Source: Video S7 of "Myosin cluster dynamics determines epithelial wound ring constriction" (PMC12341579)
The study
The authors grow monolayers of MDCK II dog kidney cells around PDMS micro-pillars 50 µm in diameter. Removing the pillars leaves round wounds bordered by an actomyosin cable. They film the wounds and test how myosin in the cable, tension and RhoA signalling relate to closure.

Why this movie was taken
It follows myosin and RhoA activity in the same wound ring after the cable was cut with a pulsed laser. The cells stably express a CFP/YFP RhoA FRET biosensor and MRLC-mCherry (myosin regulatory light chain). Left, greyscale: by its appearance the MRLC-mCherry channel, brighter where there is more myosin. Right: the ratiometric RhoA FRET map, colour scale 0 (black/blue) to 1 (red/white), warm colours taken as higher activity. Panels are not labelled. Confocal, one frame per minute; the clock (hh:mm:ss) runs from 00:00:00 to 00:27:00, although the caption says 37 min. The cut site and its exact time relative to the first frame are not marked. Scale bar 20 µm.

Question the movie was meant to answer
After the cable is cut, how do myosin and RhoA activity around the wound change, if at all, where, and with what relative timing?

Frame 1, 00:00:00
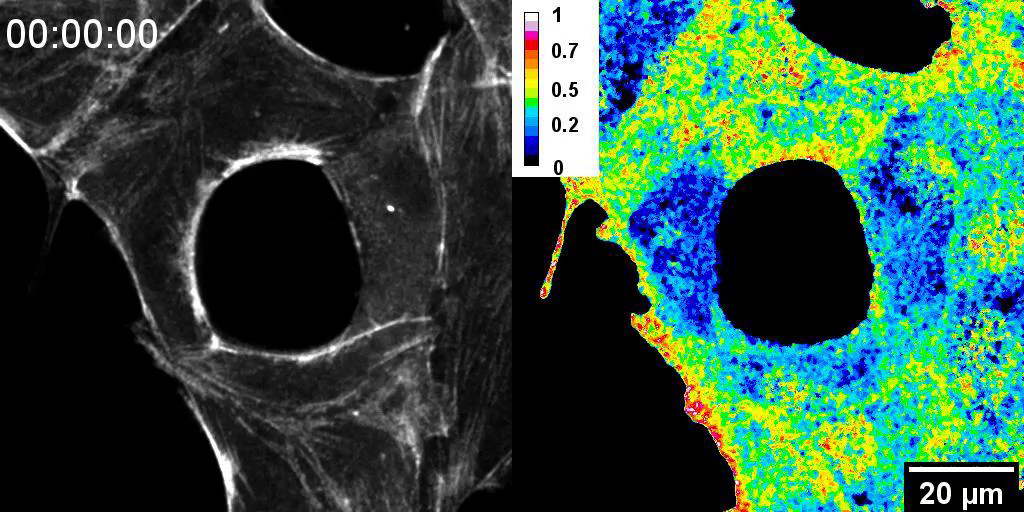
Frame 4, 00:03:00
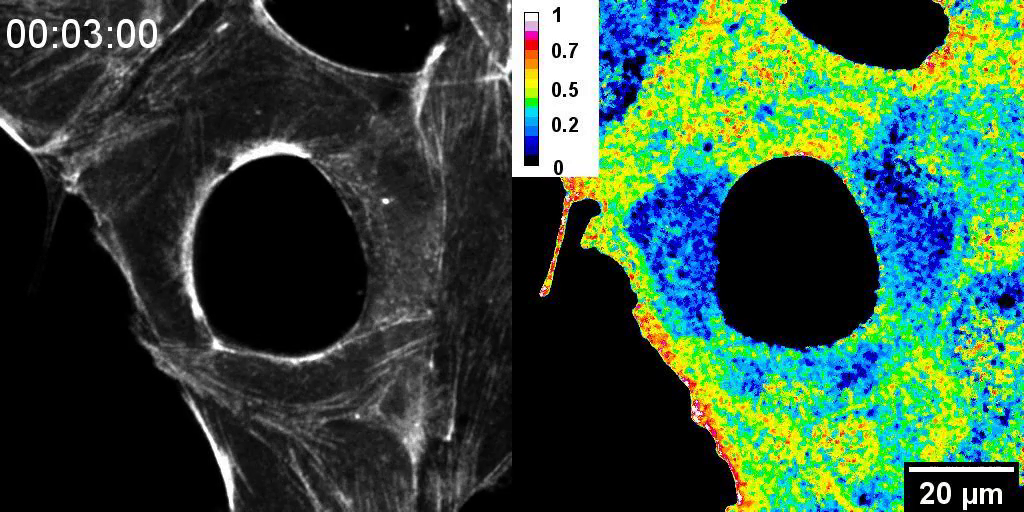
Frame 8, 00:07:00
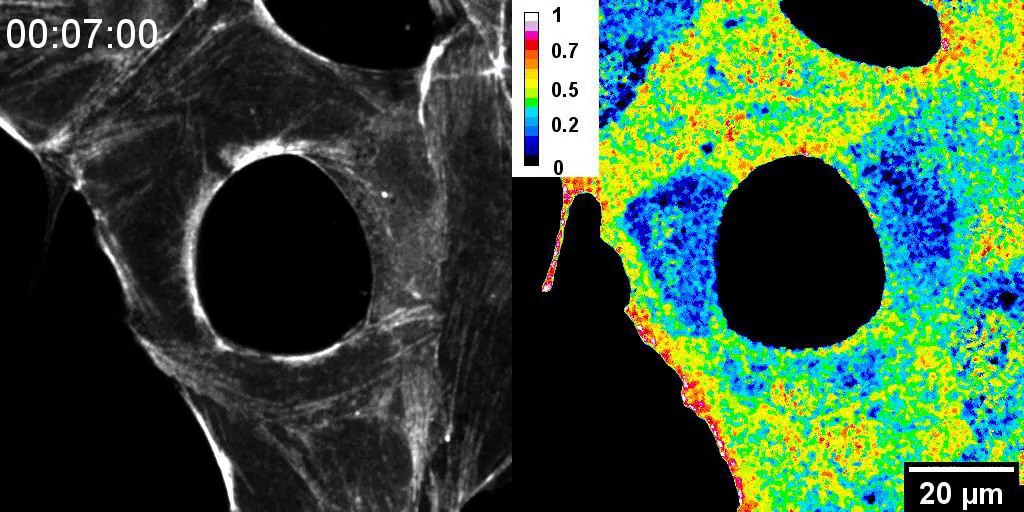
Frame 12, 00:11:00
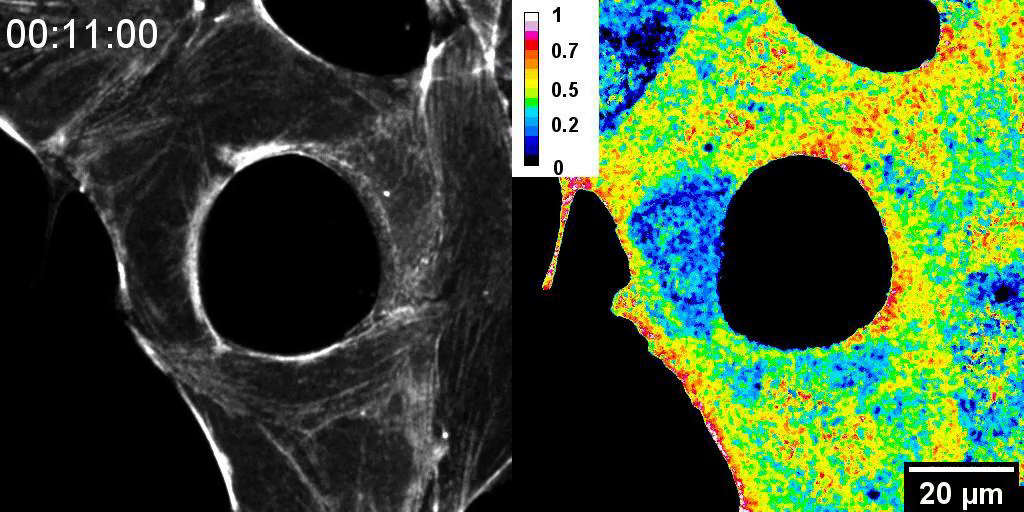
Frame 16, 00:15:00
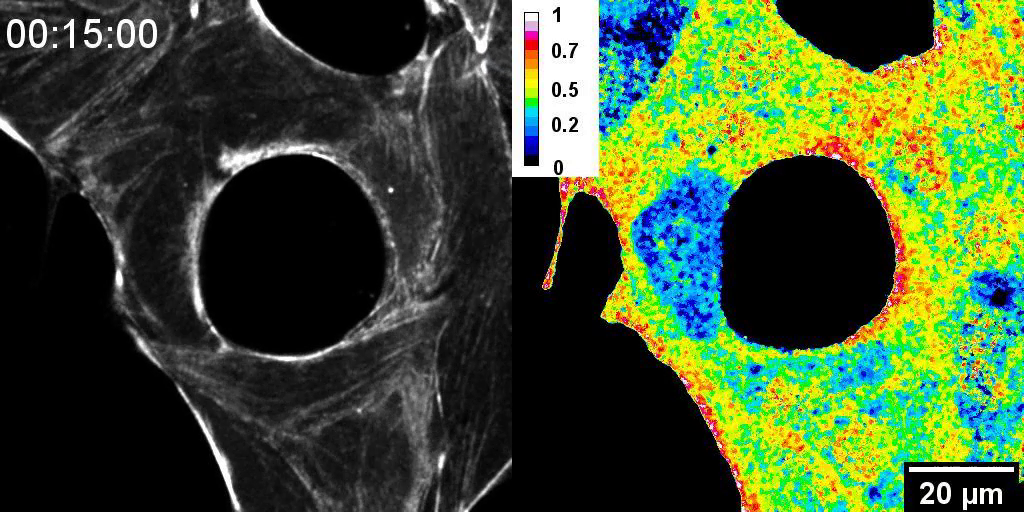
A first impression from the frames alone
Delayed, switch-like RhoA rise through most of one cell after about 7 min of no increase. Seen: a large low-ratio patch persists through 7 min while the edge is already retracting, then shrinks at 8 min and is mostly gone by 9 min, well behind the wound edge as well as at it. The low-ratio cell on the opposite side keeps its state. Inference: a threshold or cell-wide trigger, such as calcium, GEF-H1 release or accumulated deformation, fits better than a response proportional to edge movement. A quick change in cell thickness or focus could mimic it.

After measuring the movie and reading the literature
One cell's RhoA jumps minutes after the cut
In one cell on the retracting side of one wound, a reporter of the contraction switch RhoA stays flat for about seven minutes of film while myosin builds up inside the cell, then rises almost everywhere in that cell within a few minutes and later partly fades.

Limits first. This is one cell in one movie, the cut is not marked, raw CFP and YFP are unavailable, and no inactive-sensor ablation exists in the paper. The event is seen; its cause is untested.

The wound is bordered on the right by a cell with little myosin cable in frame 1, on the side that retracts. It is probably the cut cell. I decoded the FRET map through its colour bar. The cell's mean ratio is flat or slightly falling for seven frames (0.28 to 0.25), turns up at frame 8, climbs 0.08 and 0.07 in successive minutes, and reaches 0.54 by frame 16. The break is at frame 6.5 (5.5-7.5), also in a region that moves with the cell. The rise is near-synchronous to about 17 um behind the edge. Of six regions compared, only this one jumps, though an adjoining area above rises about 0.10 at the same time and the cell behind 0.10 later. It is a pulse: the ratio falls back to 0.44.

Myosin adds an order the first reader missed. Interior myosin rises through the silent period and levels off as the ratio takes off, beyond what compaction explains in the imaged plane. Edge myosin rises mainly afterwards.

The proposed threshold is only partly supported. For it: the cell lost about 14% of its width and edge speed doubled over frames 1-8 without a ratio rise. Against it: edge speed peaks at the moment of the jump (r = 0.79 with ratio change), and width tracks ratio overall (r = -0.95). A steep smooth response, or a common cause, fits too. Calcium, GEF-H1 and feedback cannot be told apart. A thickness artefact is unlikely, since sharpness, ratio noise and MRLC do not jump. A sensor response to laser injury is the main rival: another ring is bluer just after ablation than before.

The paper already reports a RhoA burst that precedes cable myosin by 4 +/- 2 min and shows it spreading behind the edge in a second ring. Its mean plot even has myosin rising ahead of RhoA early on. It does not mention the lag, synchrony, one-cell limit or interior myosin. Known feedback and calcium routes could produce such a pulse. I rate it a new case of a known kind. The deciding test is single-cell traces from the five ablations, with raw channels and the inactive sensor.

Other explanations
1. Sensor or photophysical response in a laser-injured cell: pH effect on YFP, injury and repair, bleaching (about 25%). For: in Fig 3C's ring one side is bluer at t=0 than before ablation, then overshoots by 5 min; the cell here also dips first. Against: simple bleaching would not stay flat and then overshoot; the uncut-side cell has an equally low baseline. Fig S11's inactive sensor is shown only in static rings, so this is untested.
2. Thickness or focus change (about 10%). For: cell compacts and MRLC rises. Against: MRLC rises before the jump and plateaus as the ratio takes off; MRLC sharpness and ratio pixel noise do not change. A shift only in the FRET channels cannot be excluded.
3. Smooth response to deformation or retraction speed (a rival to the threshold, not to RhoA). For: r = 0.79 and -0.95. Against: no response over frames 1-8.
4. Field-wide drift or bleaching (under 5%): other regions rise 0.05-0.13 over 27 min, slowly.
5. Palette effect (under 5%): decoded values still jump; under 5% of cell pixels are in the black bin beforehand.
6. Polarity: Methods say 'Donor/acceptor'; if literal, warm means less FRET. In Fig S11 the active sensor is warmer than the inactive one, which supports warm as active.

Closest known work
Nearest: PMC12341579 (opened; source). Same movie and same class: RhoA burst after cable ablation, before cable myosin, extending behind the edge in Fig 3C. Left as new: onset lag, near-synchrony and one-cell limit, interior MRLC rise before it; each in 1 cell.
PMC11548655 (passages opened): ionomycin raises a similar RhoA FRET sensor in 3T3 fibroblasts, first peak at 4 min and a second rise from about 8 min. Same: minute-scale RhoA rise. Differs: no wound, no epithelium.
PMC5362241 (passages opened): RhoA-myosin II positive feedback with bistability at epithelial junctions. Same: a mechanism for abrupt onset. Differs: stable junctional zones, no cut.
PMC13646499 (abstract only): mechanosensitive subcellular Rho contraction pulses in adherent cells.
PMC9616804 (abstract only): Piezo and wound closure in Drosophila.
A calcium-flash/RhoA tight-junction paper is remembered but was not returned; a lead only.

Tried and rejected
Gradual rise from frame 1 (the reader's refuter): rejected. Wave from the edge: not resolved at 1 frame/min. Drift, palette, whole-field MRLC focus jump: rejected. Lasting switch: rejected, about a third of the rise is lost by frame 28. 'Myosin-poor cell': only its edge cable is poor; interior MRLC exceeds the left cell's (43 against 29, frame 1). Fixed-box artefact: rejected, a moving region gives the same break. Interior MRLC as pure compaction: not enough, width-summed MRLC rises 35%. Not rejected: steep smooth dependence on deformation; injury-related sensor response. Repeat in mmc5, mmc6, mmc9: no RhoA channel.

